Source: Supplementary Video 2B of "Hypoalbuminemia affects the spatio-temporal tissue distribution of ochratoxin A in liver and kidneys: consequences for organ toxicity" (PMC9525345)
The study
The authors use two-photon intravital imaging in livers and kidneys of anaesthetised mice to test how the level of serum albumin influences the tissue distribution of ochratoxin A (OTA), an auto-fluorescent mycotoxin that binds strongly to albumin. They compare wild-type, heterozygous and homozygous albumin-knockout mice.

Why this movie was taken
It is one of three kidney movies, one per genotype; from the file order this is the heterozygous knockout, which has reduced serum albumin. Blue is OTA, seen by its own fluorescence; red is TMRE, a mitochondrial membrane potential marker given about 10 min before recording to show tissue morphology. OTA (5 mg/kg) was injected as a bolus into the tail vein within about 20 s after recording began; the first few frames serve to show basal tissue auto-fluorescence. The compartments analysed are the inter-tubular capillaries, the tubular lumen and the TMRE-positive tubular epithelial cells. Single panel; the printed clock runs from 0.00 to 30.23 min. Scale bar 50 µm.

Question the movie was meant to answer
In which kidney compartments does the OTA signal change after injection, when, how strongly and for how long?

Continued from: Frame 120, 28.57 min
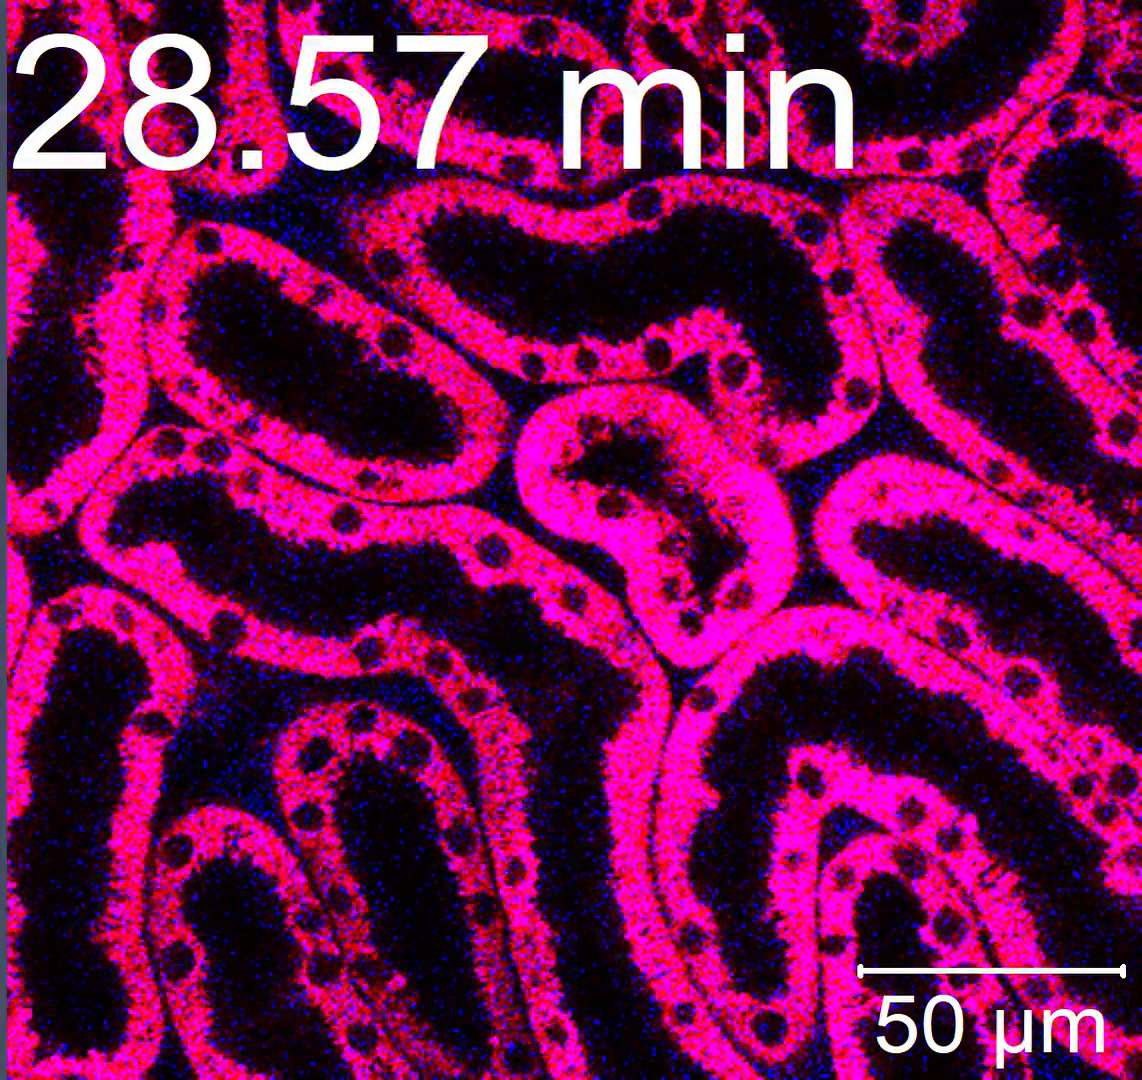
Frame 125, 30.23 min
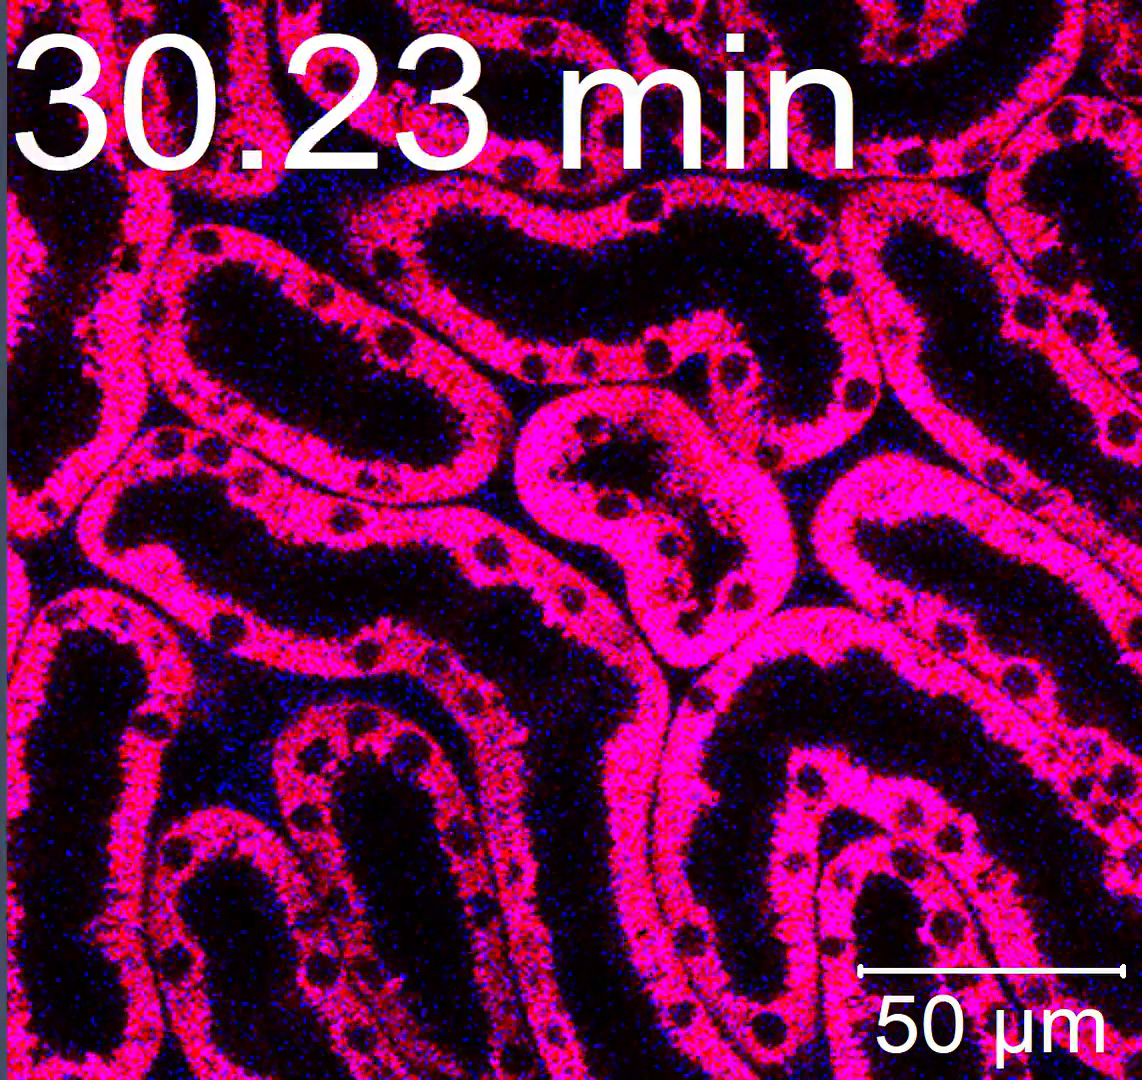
The kidney ends the recording still in its slow circulating phase: blood carries a reduced but detectable OTA load past the tubules, and no compartment changes beyond frame-to-frame noise in these last 100 seconds. The wider inter-tubular capillaries remain above the lumens at 30.23 min, so the toxin has not cleared half an hour after the bolus. A first-pass drop followed by slow decline fits rapid mixing and then gradual release from an albumin-bound pool, although this genotype alone cannot show how much the remaining albumin contributes.

The lumens stay open with sparse speckle, so no sustained wave of filtered or secreted OTA was resolved. The epithelium shows no separable gain, but bright autofluorescence could mask modest uptake, so transport through the cells is not excluded. Retained TMRE gives no sign of widespread mitochondrial depolarisation, and the compact tubule's ragged apical edge does not progress, arguing against acute injury within this period.

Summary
Peritubular blood delivers OTA to the basal side of a TMRE-loaded epithelium that encloses open urinary lumens. At 0.00 min the vessels and lumens held only sparse OTA-channel speckle, while the epithelium was already autofluorescent. The capillaries were still dark at 0.27 min, carried toxin by 0.37 min and had filled across the field by 0.43 min, as expected of perfusion; a narrow cleft between tubules filled 6–8 seconds later. The capillary signal dipped within about ten seconds of its peak, probably through mixing. A section change at 0.80–0.90 min then dimmed every compartment together. After that OTA stayed in the blood and declined slowly: the capillaries' margin over the lumens fell to a little over half by 30.23 min. No sustained gain appeared in lumens or epithelium. Long residence in blood fits buffering by the remaining albumin: bound toxin is largely held back from filtration and replenishes a small free pool as other organs probably remove it. This movie alone does not test that explanation, but the companion movie taken to be the homozygous knockout supports it: there several lumens about doubled their OTA-channel signal within 1.4 min and the epithelium also gained. The section drifted throughout, so most changes in nuclei and lumen outlines reflect a moving plane. Retained TMRE gives no sign of widespread mitochondrial depolarisation.

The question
The movie answers the question for blood and largely for urine. In the inter-tubular capillaries, OTA rises between 0.27 and 0.43 min, peaks at about 0.43 min, stands well above the lumens at 2.57 and 7.90 min, is weaker by 17.90 min, and persists at 30.23 min. In the tubular lumen there is only a trace of a few percent of the capillary rise, simultaneous with it, and no sustained rise. The homozygous movie shows that a large filtered load would have been visible, but dilute or quickly reabsorbed toxin could be missed. For the epithelium, no gain can be separated from the autofluorescence already present at 0.00 min, and a small uptake could be hidden as that baseline itself falls slowly. In the companion movie taken to be wild type, about three quarters of the capillary margin remained at 30 min, which suggests faster loss in this heterozygote; one field per genotype and display-scaled images make this tentative. Concentrations and half-life need raw intensities from several animals.

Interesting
First, the epithelial OTA-channel signal falls relative to TMRE, with a step at the section change near 0.9 min and a slow decline afterwards. A slow decline also occurs in the other two kidney movies, so it is unlikely to be a specific effect of this genotype; bleaching, a changing section, TMRE saturation or falling NAD(P)H are all possible. Confidence in any one cause is low. Unsaturated recordings with vehicle injection, plus NAD(P)H lifetime imaging, would separate these.

Second, the wide vascular spaces contain shifting dark streaks, stationary TMRE-positive spots from the first frames and, after about 0.9 min, a thin TMRE-positive line crossing one space. They probably hold several capillaries with interstitium between them, so some apparent plasma OTA could be interstitial. Confidence is moderate. Co-injecting a large fluorescent dextran and labelling endothelium would show how much leaves the vessels.

Third, the compact central tubule has dense basal TMRE, nuclei near the lumen and a ragged apical edge. Nuclear position and basal TMRE were present before OTA, so they suggest distal identity rather than toxicity; confidence is moderate. Earlier imaging found that distal cells took up more OTA than proximal cells at twice this dose (PMC8166722), yet this tubule shows no clear gain here. Staining the same region for segment markers and taking z-stacks over hours would test identity and delayed injury.

